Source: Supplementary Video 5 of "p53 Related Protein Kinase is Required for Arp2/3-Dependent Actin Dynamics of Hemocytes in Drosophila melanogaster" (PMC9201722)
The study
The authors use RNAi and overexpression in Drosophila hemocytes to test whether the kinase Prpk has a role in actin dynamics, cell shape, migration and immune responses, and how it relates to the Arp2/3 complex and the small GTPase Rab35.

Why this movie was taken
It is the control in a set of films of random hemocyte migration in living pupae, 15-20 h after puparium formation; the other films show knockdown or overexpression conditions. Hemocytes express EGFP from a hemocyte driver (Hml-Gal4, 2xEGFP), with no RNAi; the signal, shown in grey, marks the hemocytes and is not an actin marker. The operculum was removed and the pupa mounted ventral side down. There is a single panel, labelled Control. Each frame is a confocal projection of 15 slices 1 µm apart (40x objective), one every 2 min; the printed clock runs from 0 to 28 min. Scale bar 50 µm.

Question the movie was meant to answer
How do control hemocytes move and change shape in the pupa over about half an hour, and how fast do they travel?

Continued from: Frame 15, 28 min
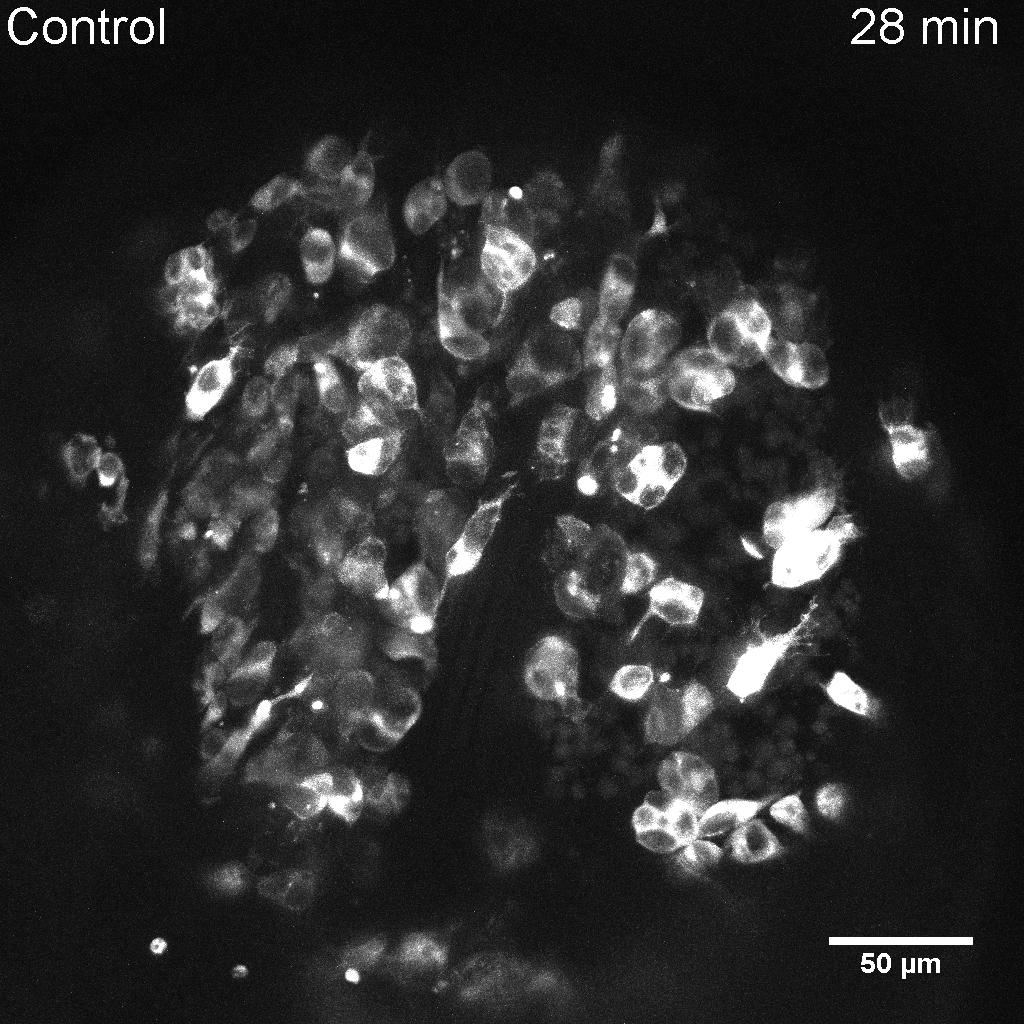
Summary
Pupal hemocytes, probably mostly phagocytic plasmatocytes, crawl individually by extending a process, anchoring it, and pulling the body forward. Actin assembly, myosin contraction and adhesion turnover are the likely machinery, but EGFP reports only cell outline. From 0 to 8 min the central spindle cell advanced behind its leading process and its rear collapsed. It then nearly stalled: the leading process stayed attached through 16-20 min, while the trailing strand was lost by 16 min and a new ragged process grew from that rear end by 28 min. Both ends can protrude, but reversed crawling was not seen. The bright angular cell kept a long arm and an almost fixed rear from 0 to 20 min, then pulled its rear forward in two steps by 28 min while the arm tip stayed near its earlier place. The bright lateral cell repeatedly shortened and regrew a tail, rounded at 18-20 min, and had a tuft at the opposite end by 24-28 min. Clustered, vacuolated cells changed shape but mostly stayed in place.

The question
Partly answered. Control hemocytes move in bursts separated by pauses, with reversible rounding, elongation and branching (compare 0, 8, 20 and 28 min). The whole specimen drifts about 11 µm in 28 min, fastest at the start (5 µm by 8 min). After subtracting it, the spindle cell covered about 14 µm by 8 min (1.7 µm/min) but only 18-19 µm by 28 min (0.7 µm/min). The angular cell, which moved against the drift, covered about 25 µm (0.9 µm/min), some 20 µm of it after 20 min, with a peak rear speed of 6 µm/min. About thirty cells that could be followed automatically had a median net speed near 0.25 µm/min; this is rough and favours cells that keep their shape. For comparison, control hemocytes earlier in metamorphosis (2-4 h) average 2.2-2.8 µm/min (PMC3744071), although stage, site and sampling differ. A firm population mean needs manual or depth-resolved tracking and comparison with the other films.

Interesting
1. Heavily vacuolated hemocytes travel little, notably the multi-compartment cell beside the midline gap, which shifts only about 3-4 µm against the tissue. Phagocytic load could limit motility, but the link is weak: in embryos, excess dying cells slow macrophages, yet vacuole number correlates only slightly with speed in controls and not at all in the overloaded mutant (PMC7428013). Crowding, adhesion or contact with dying cells could explain it. Confidence: low. Test: label phagosomes and lysosomes, relate vacuole volume to drift-corrected speed, and block engulfment, for example with draper RNAi.

2. The angular cell's rear moves in sudden steps, about 8 µm by 22 min and 12 µm by 28 min, while its arm holds. This suggests tension builds until rear adhesions fail. Confidence: moderate for the stepping, low for the mechanism. Test: image faster with myosin, integrin and actin reporters, and sever the arm or rear with a laser.

3. The bright lateral cell shows a process at one end until 16 min, rounds at 18-20 min, and has a tuft at the opposite end by 24-28 min. Rounding may reset polarity. Confidence: moderate for losing the first process, low for the polarity switch, because a dim cell pressed against it could supply part of the tuft and it did not crawl off. Test: label neighbouring cells in different colours, follow such cells longer with Rac activity or PIP3 sensors, and ask whether rounding predicts turning.

